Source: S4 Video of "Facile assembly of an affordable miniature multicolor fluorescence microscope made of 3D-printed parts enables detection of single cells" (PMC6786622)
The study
The authors build a small bright-field and three-channel fluorescence microscope from 3D-printed parts, LEDs, a Raspberry Pi camera and its plastic lens, and test it on several kinds of cell sample.

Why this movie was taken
It is the long-term culture test. THP-1 cells (human monocytic line), with no treatment described, were put in medium in a sealed PDMS chamber on a cover slide. The whole microscope stood in an incubator at 37°C with 5% CO2. Bright-field only: grey levels, no fluorescent marker. The file opens with a title card reading 23.5 hours, 15 min intervals. The methods give images every 15 min for about 24 h, then every minute for about the last 2 h. The last frame is a single panel with the clock at 02:15:00; it probably belongs to the one-minute series with a restarted clock, but this is not stated. A black scale bar is drawn; its length is not given.

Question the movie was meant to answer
What can be seen of the cells' shape, position and number over time when they are filmed with this microscope inside an incubator?

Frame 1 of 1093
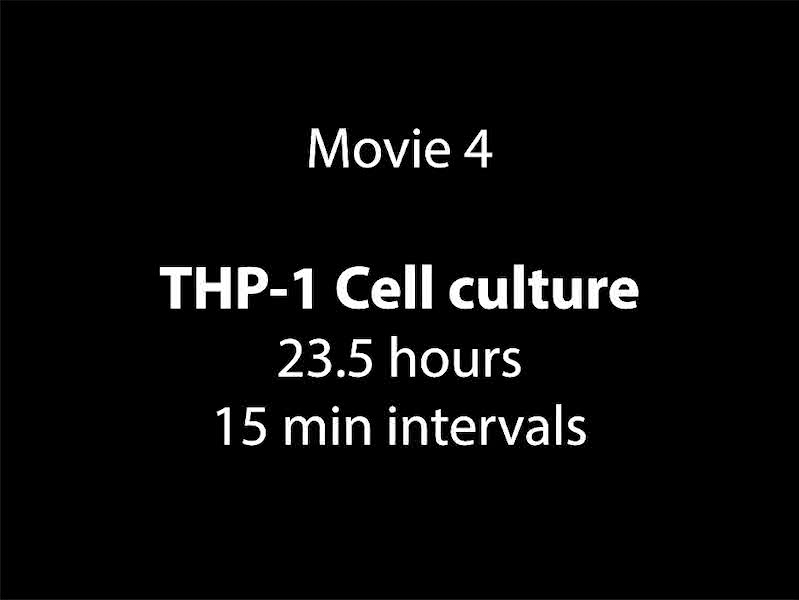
THP-1 cells are human leukaemic monocytes that, in ordinary culture, live as single round cells or loose clumps in suspension, dividing roughly every one to two days. Beneath the plasma membrane, an actin-myosin cortex holds each cell round; when actin polymerises locally or the cortex weakens, the cell can push out ruffles, pseudopods or blebs. Untreated cells generally adhere weakly, whereas phorbol ester or similar stimuli make them attach, spread and become macrophage-like. No such treatment is described here, so I would expect mostly round, loosely settled cells, some of which crawl, drift or touch neighbours.

The sealed chamber supplies a finite volume of medium, and the incubator supplies warmth and CO2, which PDMS lets through. The test is whether cells keep their shape, move and multiply there. About a day at 15-minute steps spans around one cell cycle at most, so only a fraction of cells may divide; mitotic rounding and cleavage, lasting roughly an hour, would occupy just a few images. With no marker, contrast comes from cells refracting and absorbing light, so viability and cell-cycle stage must be inferred from form and behaviour.

This frame is only the title card, announcing 23.5 hours of culture; no cells are visible, so their starting state is still unknown.

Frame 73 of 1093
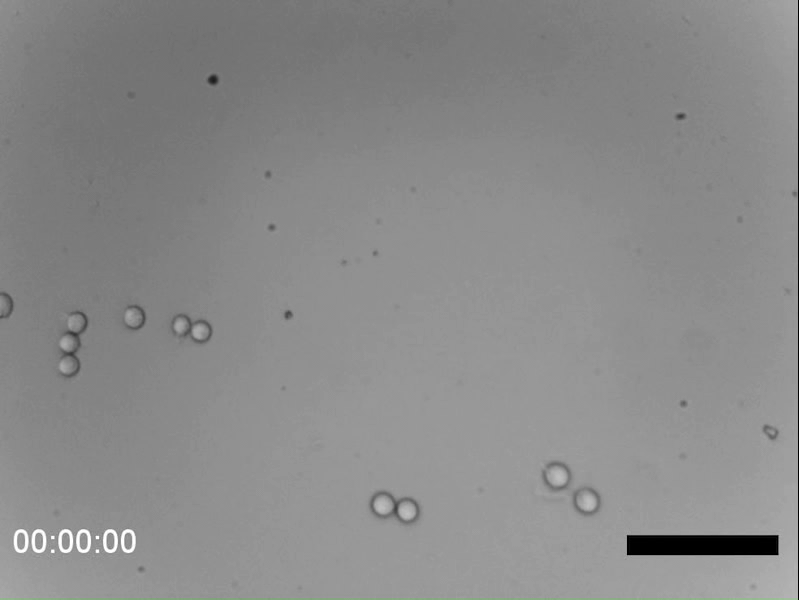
At the start of the culture the THP-1 cells are in their suspension state: ten whole cells and one cut by the field edge, all round and smooth-rimmed, with no clear spreading, pseudopods or blebs. That shape fits a cortex under even actomyosin tension and little grip on the glass, as expected for untreated monocytes that have just settled. Their intact outlines suggest they survived loading, although shape alone does not prove viability.

Several cells already touch, in a chain of three and two pairs, while two others lie close but apart. These contacts could be sister cells still together after division, weak adhesion between cells, or chance settling; a single time point cannot separate these. The two neighbours lying apart look larger than the cells in the chain, perhaps because they are further through growth, though focus could also alter apparent size. At this low density nutrients should not be limiting soon, and each cell can probably be followed individually.

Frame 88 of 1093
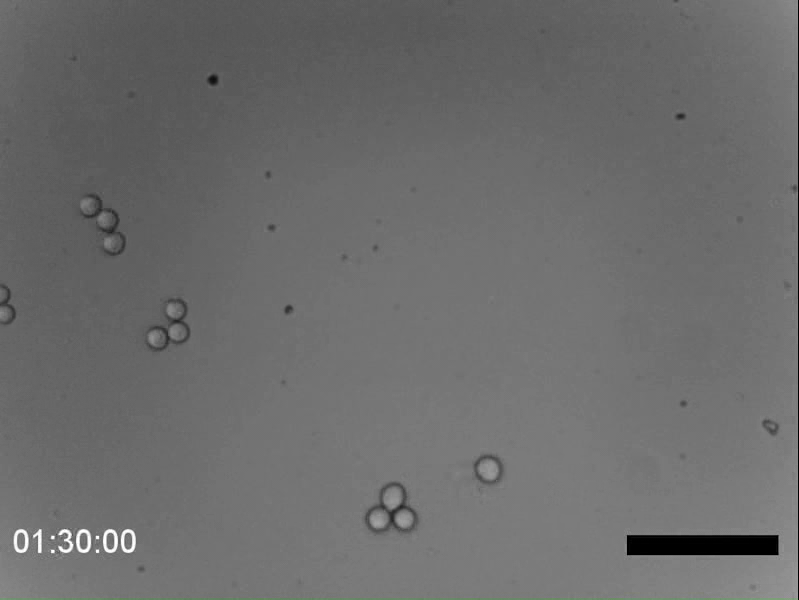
One of the two large THP-1 cells can grip the glass and reshape its cortex, so untreated does not mean inert. The large cells touch by 15 minutes; by 45 minutes one appears to have joined the lower pair, while the other has become flat and irregular. At 1 h it extends a thin process, and by 1 h 15 min it is round again, near where that process had reached. Probably actin-driven protrusion and weak adhesion gave way to cortical contraction; whether the process led the body or was an anchored tail that pulled it back is unclear. My first reading of little grip was too general: a faint streak beside this pair at the start may already have been a thin protrusion.

The other cells stay mostly round while their groups join, split and regroup, indicating weak, reversible contacts; drift could move them as well as crawling. Ten whole cells remain. At the border, the large cut cell seen until 30 minutes is replaced by a smaller one at 45 minutes and by two small touching cells at 1 h, so it may have divided, although exchange with cells outside the field would look the same.

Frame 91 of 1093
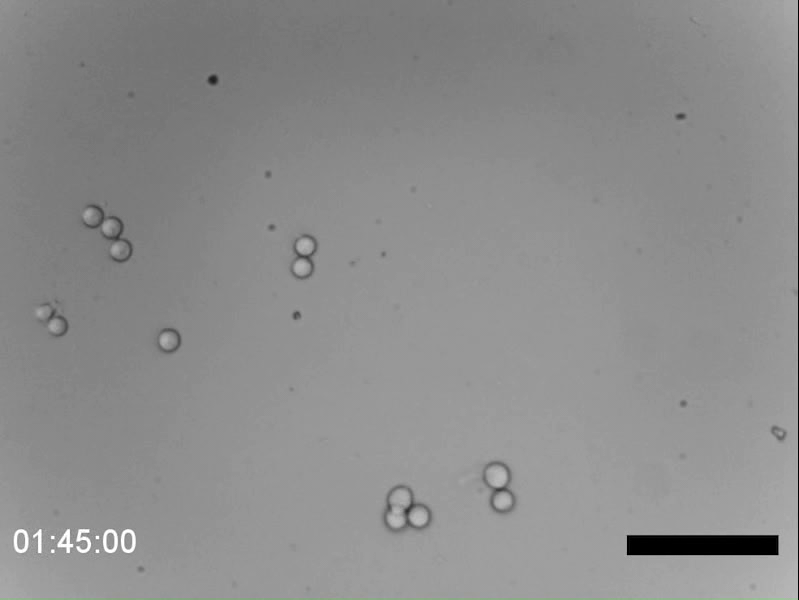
The THP-1 cells keep regrouping, and one more is in view, but arrival explains it better than division. A smaller round cell now touches the large one that had retracted its process; the large cell has not shrunk, as a mother splitting into two daughters should. The newcomer probably settled from the medium or came from elsewhere in the chamber.

The other trio has lost two cells, leaving one behind, and a touching pair now lies about six cell diameters away. If this is the same pair, two round cells keeping contact over that distance fit being carried by fluid better than crawling, though a 15-minute gap cannot prove identity. The chain, lower trio and large cell shift little more than nearby loose debris, so most of their displacement is probably sample or stage drift.

The two edge cells are now wholly inside, still touching. Both are small, so they could be sisters from a division at the border or two cells that entered separately. One has an uneven rim, perhaps a small protrusion, bleb or attached debris.

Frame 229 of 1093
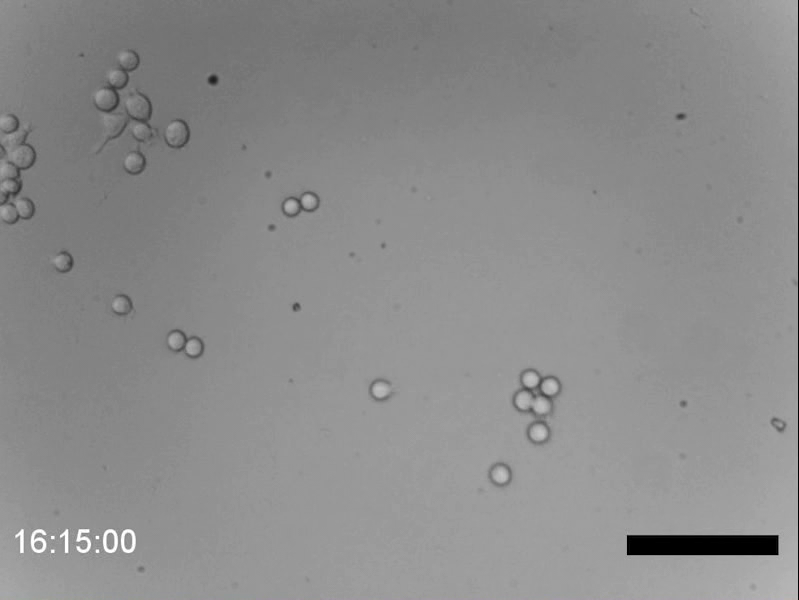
Division now builds the THP-1 population: about thirteen cells at 1 h 45 min have become about thirty at 16 h 15 min. The large cell that had gripped the glass is two smaller touching cells at 2 h 15 min. Between 5 h 15 min and 7 h the count rises from 16 to 24, while seven large round cells are each replaced by two touching cells about four-fifths as wide, as expected when volume is halved. They include the isolated cell that had sat still for hours and both members of the upper pair. Two more isolated round cells do the same, between 15 h 15 min and 15 h 30 min and between 16 h and 16 h 15 min; the first put out a broad lobe at 14 h 30 min and was round again 15 minutes later. Cleavage falls between images, and cells also enter and leave. The early burst could reflect partly synchronised cells, or chance.

Several cells in the upper group have irregular bodies or tails by 13 h 45 min, and later one is flattened with a long process. This suggests local actin protrusion and adhesion; most cells stay round, which argues against wholesale macrophage differentiation. Groups repeatedly assemble and disperse while nearby debris barely shifts, so stage drift cannot explain these moves; crawling and fluid transport both could.

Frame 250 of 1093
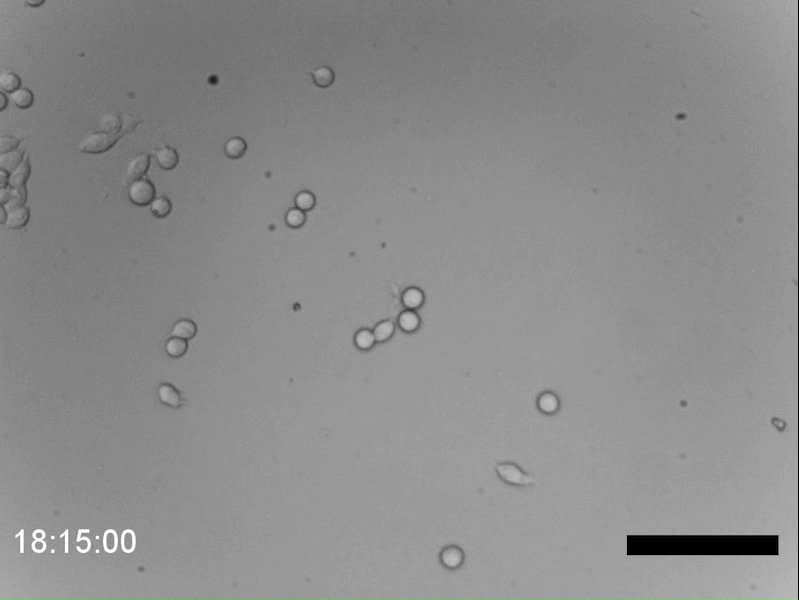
The THP-1 cells are cycling between a round, loosely held state and a polarised, gripping one, and the switch takes no more than about 15 to 30 minutes. Below the group of four, one cell becomes spindle-shaped and sends out a long thin process at 17 h 15 min; by 17 h 30 min its body has moved about one cell diameter toward that process, with a pale lobe left at the other end. By 17 h 45 min it has come back, flattened. It therefore shuttles along one axis and makes little net progress, probably as actin protrusion and myosin contraction alternate between its ends, with brief adhesions to the glass.

The group of four, if it is the same cells, moves about five cell diameters between 17 h 30 min and 17 h 45 min, then opens into a chain containing one elongated cell. The spindle cell and the central pair stay close to their places, which weakens my fluid-transport explanation: a uniform current should carry weakly attached neighbours too. Active crawling, perhaps with towing, now fits better.

In the upper group, an elongated cell and flattened neighbour suggest longer-lasting adhesion. One large round cell there is replaced by two touching, smaller cells between 16 h 15 min and 16 h 30 min, a probable division; the total stays near thirty.

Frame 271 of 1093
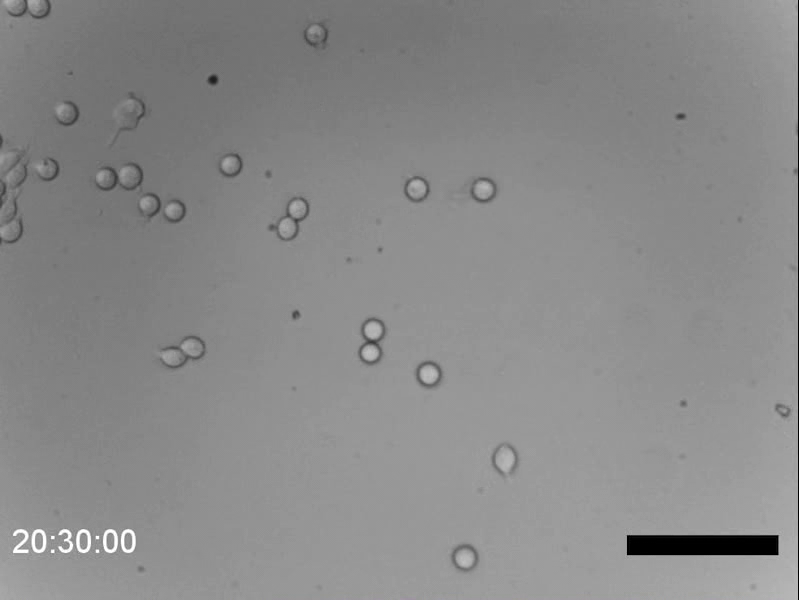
The THP-1 cells now seem to move individually, which strengthens active crawling over bulk flow. The group of four compacts, resolves into two pairs by 19 h, and then one pair separates while the other stays together nearby. By 20 h 30 min one of the separated cells is probably the round cell far above, still bordered by a faint streak like the one beside it in the group. That material apparently travels with the cell, so it may be a thin tail or attached debris. The lower-left pair protrudes, rounds up and elongates again without parting, so its contact survives repeated cortical remodelling.

In the upper group, spindle cells shorten or flatten; one ends broad and thin with a long tail while most neighbours are round, so adhesion remains reversible. The largest round cell there has probably divided: at 18 h 30 min two overlapping, smaller cells lie where it was at 18 h 15 min. Cleavage itself falls between the images, and the total stays just under thirty, so some cells must also have left.

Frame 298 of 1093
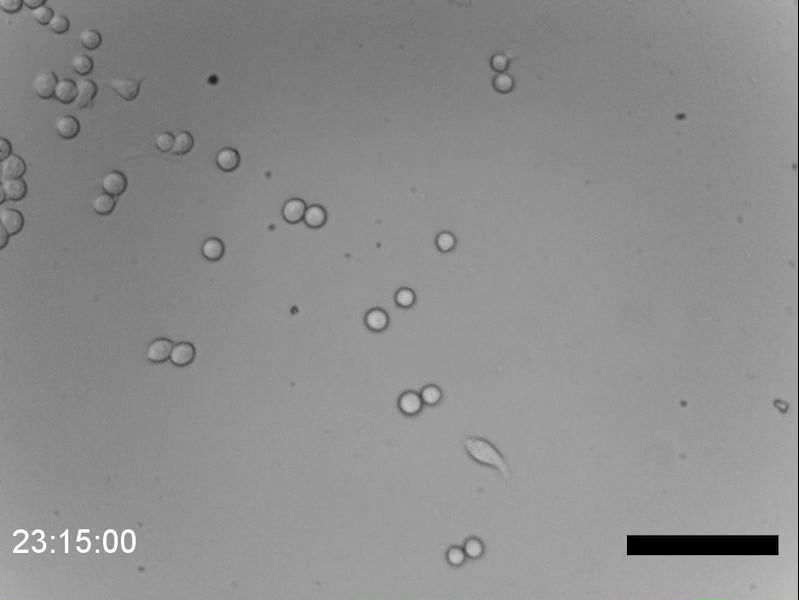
The THP-1 cells keep dividing. Below the central pair, a large round cell becomes slightly oval at 21 h 30 min and is two touching, smaller cells at 21 h 45 min. The upper round cell gives way to a small pair between 21 h 45 min and 22 h, and the bottom cell does so between 22 h 45 min and 23 h. The new cells are about four-fifths of the mother's diameter, as expected when volume is halved. Cleavage itself falls between images. The count rises to the high thirties, though entry at the crowded edge contributes.

The new sisters separate readily: by 23 h 15 min a small cell lies beside each former central-pair member, suggesting a partner exchange. By contrast, the lower-left pair stays together while changing shape. The spindle cell extends a long tail, contracts within 15 minutes, then elongates again; upper-group cells also alternate between round and tailed, so growth and motility persist together.

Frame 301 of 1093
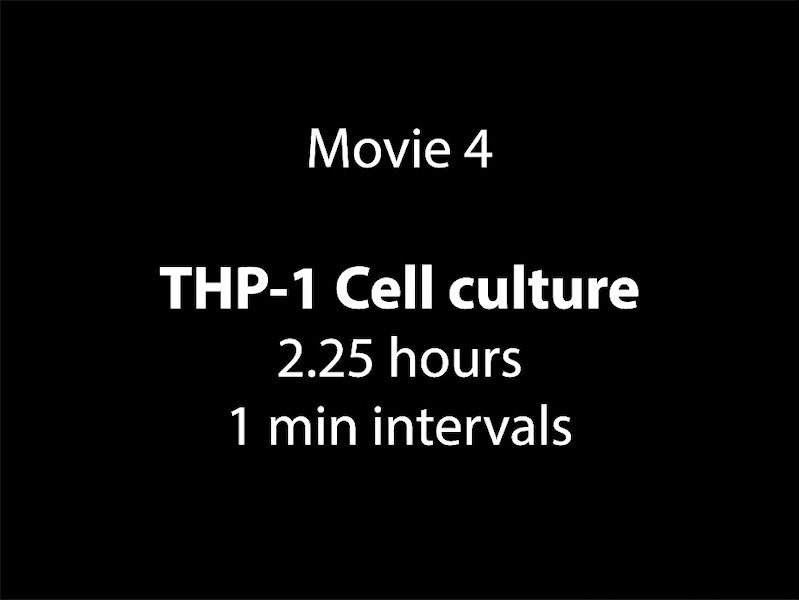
The THP-1 cells are out of view behind a second title card, so nothing new can be said about their behaviour. The card announces 2.25 hours at one-minute intervals, confirming that a faster series follows. It does not say whether the same cells are followed or how much time passed in between.

The new pace suits the processes that the 15-minute steps skipped. In cultured mammalian cells generally, an actomyosin ring closes the cleavage furrow within roughly ten minutes, so any division should now span several images instead of falling between two. Protrusion and retraction also run over minutes, so it should become clear whether a thin process leads the body or trails as an anchored tail. Continuous tracks can test active crawling against passive transport, and my suggested partner exchange relied on identities that coarse sampling could not secure. In just over two hours, only a few cells are likely to divide.

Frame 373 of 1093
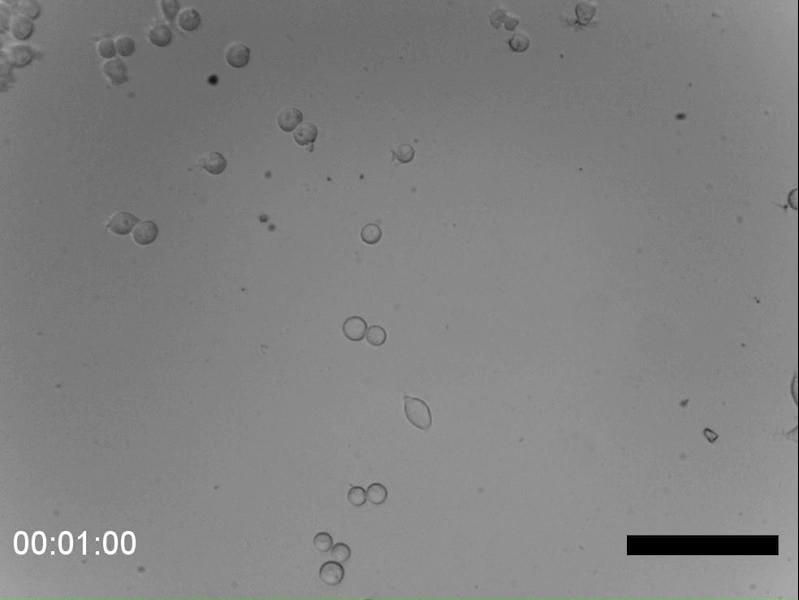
The one-minute series opens with THP-1 cells in the same two states as before: most are round with smooth rims, and a minority grip the glass. Just over thirty cells are in view, counting those at the edges, so the density is close to the end of the slow series. Large cells paired with smaller ones recur in the centre and at the bottom, which suggests the same field soon afterwards, but neither is proven. The small cells are still about four-fifths of the larger ones' diameter, so if they are the recent daughters, they have regrown little.

Below the central pair, one cell is lemon-shaped, drawn to a short point at one end, probably where an adhesion holds it against cortical tension. Several upper cells carry stubby processes, while two small, lobed bodies near the upper right edge might be blebbing or dying cells, or clustered debris. With one time point, no movement or division can yet be judged.

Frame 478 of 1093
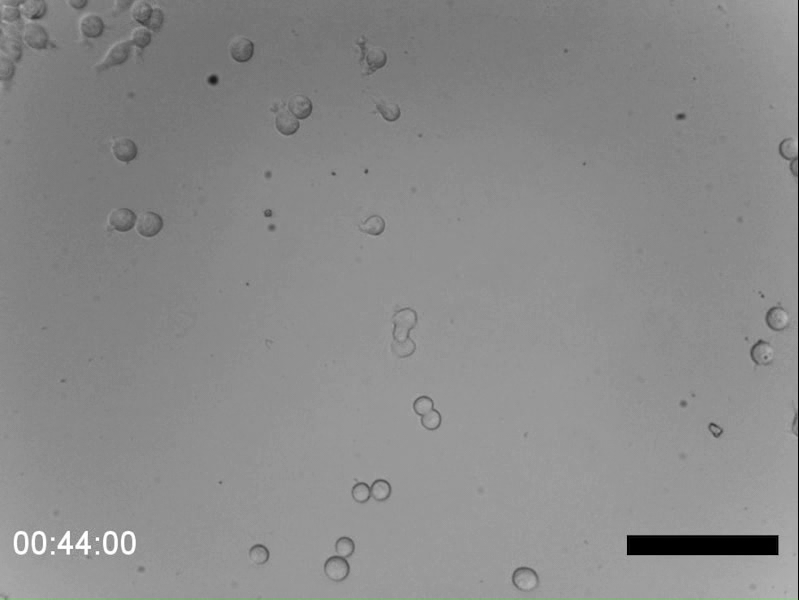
The THP-1 cells give their clearest division so far. The lemon-shaped cell has drawn in its point by 3 min and stays large and nearly round until 30 min; a waist appears at about 32 min, is deep by 37 min, and leaves two smaller touching cells by 44 min. This sequence fits mitotic rounding, as adhesions loosen and the cortex stiffens, followed by actomyosin-ring cleavage over roughly ten minutes. With no DNA marker, entry into mitosis cannot be timed. The central pair's dumbbell shape at 44 min is probably not another division, since two cells were already there, repeatedly changing shape.

To the upper left, one cell crawls about four diameters: at first a ragged lobe leads it, then from 22 to about 30 min a long process trails behind and is pulled in. Here the process is an anchored tail. A ragged-edged cell from the top moves more than eight diameters; its ragged lobes change shape and usually lie on the side toward which it moves, so they are probably pseudopods rather than debris. At the bottom, a round newcomer loops out and doubles back past a nearly still pair. A fibrous scrap probably swept across the field at 3 to 4 min without moving the settled cells, so current alone does not explain such paths.

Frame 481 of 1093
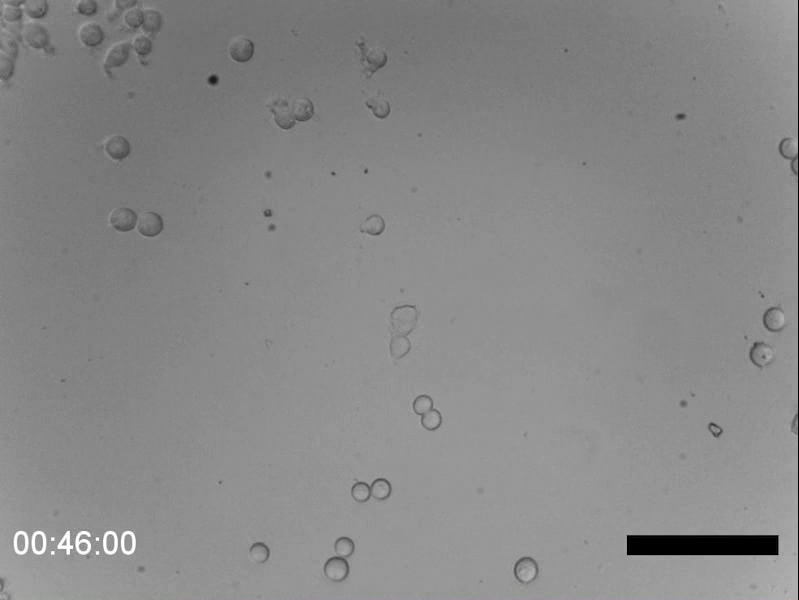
Protrusion in these THP-1 cells takes only a minute or two. In the upper pair, the outer cell is round at 44 min with a small lump beside it; by 45 min it has pushed a ragged lobe out to that lump, so the lump was perhaps already part of its front. To one side of this pair, a tailed cell thickens its process while its body shifts about a third of a diameter toward it, so here the process leads, unlike the anchored tail seen earlier. Probably actin assembly drives the front out and myosin brings up the rear.

In the central pair, the upper cell draws in its neck and spreads into a broad, angular edge while its partner tapers at the far end. These corners suggest adhesions under tension, as if the cells pull apart, and support shape change rather than division. The new daughters stay round and touching, not yet moving.

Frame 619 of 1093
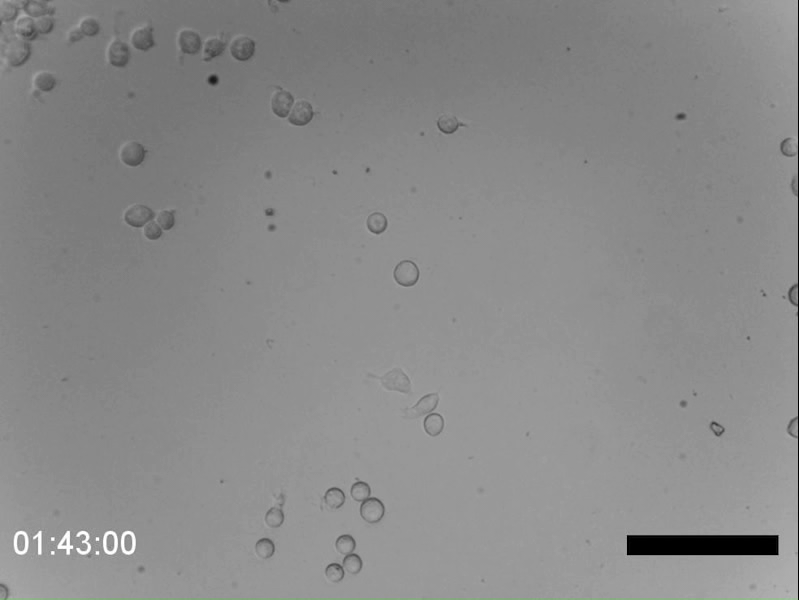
Two more THP-1 cells divide, and the one-minute steps catch both furrows. The large cell of the bottom pair lengthens at 48 min, is pinched at 50 min and is two smaller cells by 52 min. The inner cell of the left-hand pair is notched at 1 h 34 min and is two cells by about 1 h 39 min. The latter stayed round while its partner stretched and pulled back a process, so rounding is controlled cell by cell, as expected of mitosis. A furrow closing in about five minutes fits an actomyosin ring.

One daughter of the earlier lemon-shaped cell has spread a process by 1 h 7 min, and both taper by 1 h 24 min, so adhesion returns roughly half an hour after cleavage, probably as the cortex softens. The central pair does pull apart, supporting traction rather than division. Its upper cell stretches into a spindle, then is smooth and round by 1 h 43 min.

The large round newcomer travels more than ten diameters along a curved path to join the bottom cells, mostly without a visible process, so its propulsion remains unclear. Others enter or leave, so cell count alone cannot measure growth.

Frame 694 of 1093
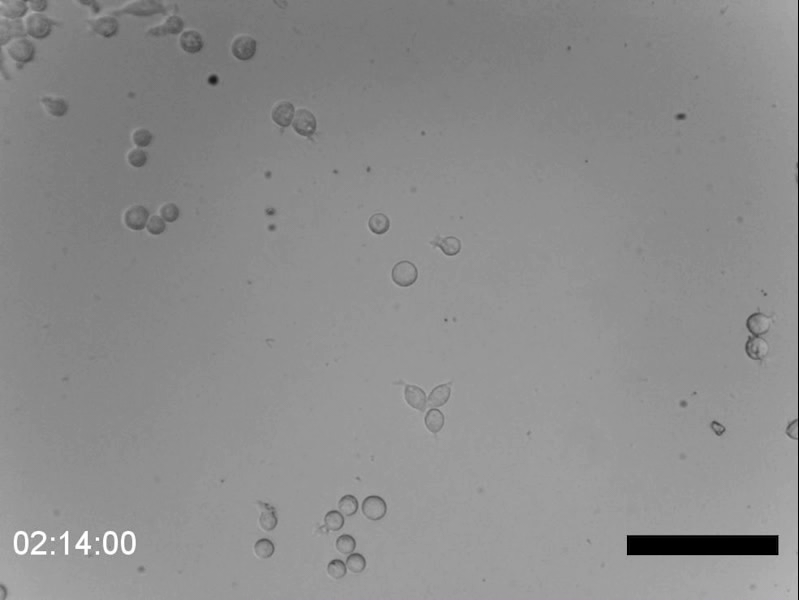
Another THP-1 cell divides: the round cell above the left-hand trio is barely oval at 1 h 48 min, has a deep furrow at 1 h 52 min and is two touching, smaller cells by 1 h 54 min, again fitting an actomyosin ring. These daughters are still round and together 20 minutes later. The trio's own daughters are also round, more than half an hour after appearing, so my half-hour estimate for regained adhesion is not a general rule.

A small tailed cell travels about three diameters between 1 h 48 min and 1 h 54 min, pauses, then turns back. Its process already points toward the new path before the turn, suggesting that actin protrusion steers it.

The spread cell near the first daughters moves in, and all three meet with their tapered ends outward, probably still gripping the glass. The touching pair beside the far edge entered as two cells, then nearly stopped, so that gain is migration, not division.

